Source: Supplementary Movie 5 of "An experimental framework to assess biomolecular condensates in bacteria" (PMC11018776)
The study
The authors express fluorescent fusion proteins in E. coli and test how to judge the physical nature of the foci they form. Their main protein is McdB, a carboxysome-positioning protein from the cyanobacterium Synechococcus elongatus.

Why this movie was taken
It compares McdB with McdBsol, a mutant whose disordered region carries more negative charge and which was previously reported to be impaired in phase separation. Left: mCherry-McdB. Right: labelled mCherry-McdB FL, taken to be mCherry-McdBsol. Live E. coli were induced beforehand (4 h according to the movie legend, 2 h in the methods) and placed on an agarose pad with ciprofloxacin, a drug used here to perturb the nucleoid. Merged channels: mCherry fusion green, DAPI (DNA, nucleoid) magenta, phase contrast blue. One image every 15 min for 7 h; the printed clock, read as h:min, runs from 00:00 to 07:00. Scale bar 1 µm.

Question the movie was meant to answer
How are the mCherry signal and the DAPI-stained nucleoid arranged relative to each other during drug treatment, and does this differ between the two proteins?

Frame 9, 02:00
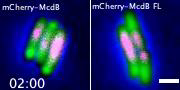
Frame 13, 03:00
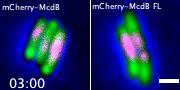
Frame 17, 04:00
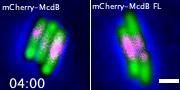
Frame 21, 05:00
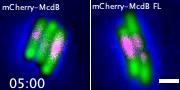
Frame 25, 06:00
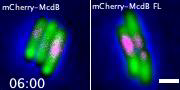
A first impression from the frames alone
Protein and DNA demix progressively with McdBsol but not with McdB. Seen: the large McdBsol nucleoid starts with mixed DNA and protein signal and ends nearly pure DAPI as its mCherry drops by almost 40% (notes), while the large McdB nucleoid stays visibly mixed. Inference: the McdBsol nucleoid becomes a tighter sieve as it shortens, so exclusion itself increases over time and the DNA edge does not merely move. Uniform mCherry bleaching fits poorly because the vacated margin gains protein, though display saturation could hide loss at the pole. Different DNA density, and not protein type, could explain the contrast.

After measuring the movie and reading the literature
Shrinking DNA depletes protein; mutant difference unproven
As the bacterial chromosome shrinks under an antibiotic, one of three chromosome regions with the mutant protein loses that protein strongly, but the paper's own line plots show the normal protein being depleted over the DNA in four of four cells, so a difference between the two proteins is not shown.

The claim has two parts: protein is increasingly depleted over the shrinking chromosome, and this happens with McdBsol but not McdB. The second part comes out against the claim. Its needed controls (free mCherry under the drug, unclipped DAPI, many cells) are not available.

What is seen for McdBsol: in the large cell, mCherry over the DNA core falls to 0.60-0.68 of its early value while the vacated lower side rises to 1.14-1.16. The pole-independent index falls 28% (25% from the first two frames) and follows nucleoid length (rho 0.91). Drift is at most 0.2 px and the axis placement hardly matters (0.69-0.73). Bleaching cannot produce loss and gain in one cell. So the dip itself deepens. Its size is uncertain: the pole is near display saturation at the start, focus may have shifted early, the rim broadens later, and the upper side loses signal.

This large effect is 1 of 3 McdBsol nucleoids. Another falls 9%, and the third does not fall (1.02). All 3 McdB nucleoids fall 6-10% from f3-8, though one is unchanged from f1-2 and the large one partly recovers at the end. The groups do not separate (permutation p = 0.8, with little power). The 'mixed' look of the McdB nucleoid is shaped by clipped, fading DAPI above bright, flat mCherry.

The source figure weighs most. Fig. S6 shows these same fields and line profiles: the over-DNA dip deepens in 4 of 4 McdB cells, in one from about 0.35 to 0.11, and in 3 of 4 McdBsol cells (read by eye). The authors discuss encroachment of McdBsol into vacated space and a slight rearrangement of cytoplasmic McdB, not the deepening. Figs 2 and S1 have no drug treatment of the nucleoid.

The likely, untested cause is that denser DNA leaves less room for soluble fusion protein of either kind. The nearest outside case is a polar complex that enters space freed by DNA loss yet stays out of the residual nucleoid (PMC5966378). Ciprofloxacin supercompaction is known (PMC12462666). Charge-specific repulsion is not excluded, but nothing here separates it from crowding. Two other movies opened carry no DNA stain.

Verdict: progressive depletion is confirmed in one large McdBsol cell; McdBsol specificity is not supported and runs against the paper's own plots. What remains new is only the time course in that cell. Low interest.

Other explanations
1. McdBsol-specific repulsion (charge). For: strongest fall is in a McdBsol cell; at matched DNA length (20-23 px) index 0.64 against 0.90 for McdB. Against: it starts lower too (0.87 against 1.02 at 32-36 px), 1 of 3 McdBsol nucleoids shows no fall, permutation p = 0.8, and McdB deepens in 4 of 4 published profiles. About 12%; not excluded.
2. Bleaching, leakage or display scaling. For: panel green falls 13% after f5 and the rim broadens. Against: late/early is 0.60 over DNA but 1.16 next to it in the same cell; uniform loss cannot do this. About 5% as sole cause.
3. Focus change or saturation. For: early core rise with a dimmer pole (245 to 216) at f6, reversal by f13; near-saturated pole; broadening rim. Against: more blur should fill the dip; the pole-independent index also falls. About 8%; may change the size.
4. Only the DNA edge moves, with constant mixing. Against: the core itself drops (0.60-0.68). About 5%.

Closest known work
Nearest: PMC11018776 (source, opened): Fig. S6b,d plots the same before/after dip. Left as new: only the frame-by-frame course, in one large McdBsol cell.
PMC5966378 (opened): DNA degraded by colicin E2; a dynamic polar protein complex relocates to the vacated area but remains excluded from the residual nucleoid. Same: protein follows retreating DNA. Differs: degradation, another protein.
PMC12462666 (opened): ciprofloxacin-induced DNA supercompaction; no excluded-protein measurement in passages read.
PMC12706056 (opened): GFPs of charge -30 to +25 localise alike in transition phase; exclusion there is from glycogen, no drug, so only indirect evidence against charge.
PMC3636022 (opened): nucleoid crowding excludes aggregates.
PMC12187137 (opened): polysomes and 50-200 nm particles excluded from DNA.
PMC10554743 (opened): IDR charge tunes McdB condensation in vitro; no nucleoid test in passages read.
PMC12858079 (opened): electrostatic simulation of nucleoid organisation.

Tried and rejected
Panel green and clipped-pixel counts; drift (at most 0.2 px) and 18 axis placements; centroid-following and fixed windows; block-by-block late/early ratio. Rejected: DAPI density (clipped); pole ratios in small cells (neighbours overlap; by this ratio McdBsol_dn does not fall, WT_M falls in f9-29); matching movie cells to single S6 profiles; comparing degree of compaction (McdB DAPI fading shortens length at fixed threshold). The 3-against-3 permutation test has too little power to prove equality.

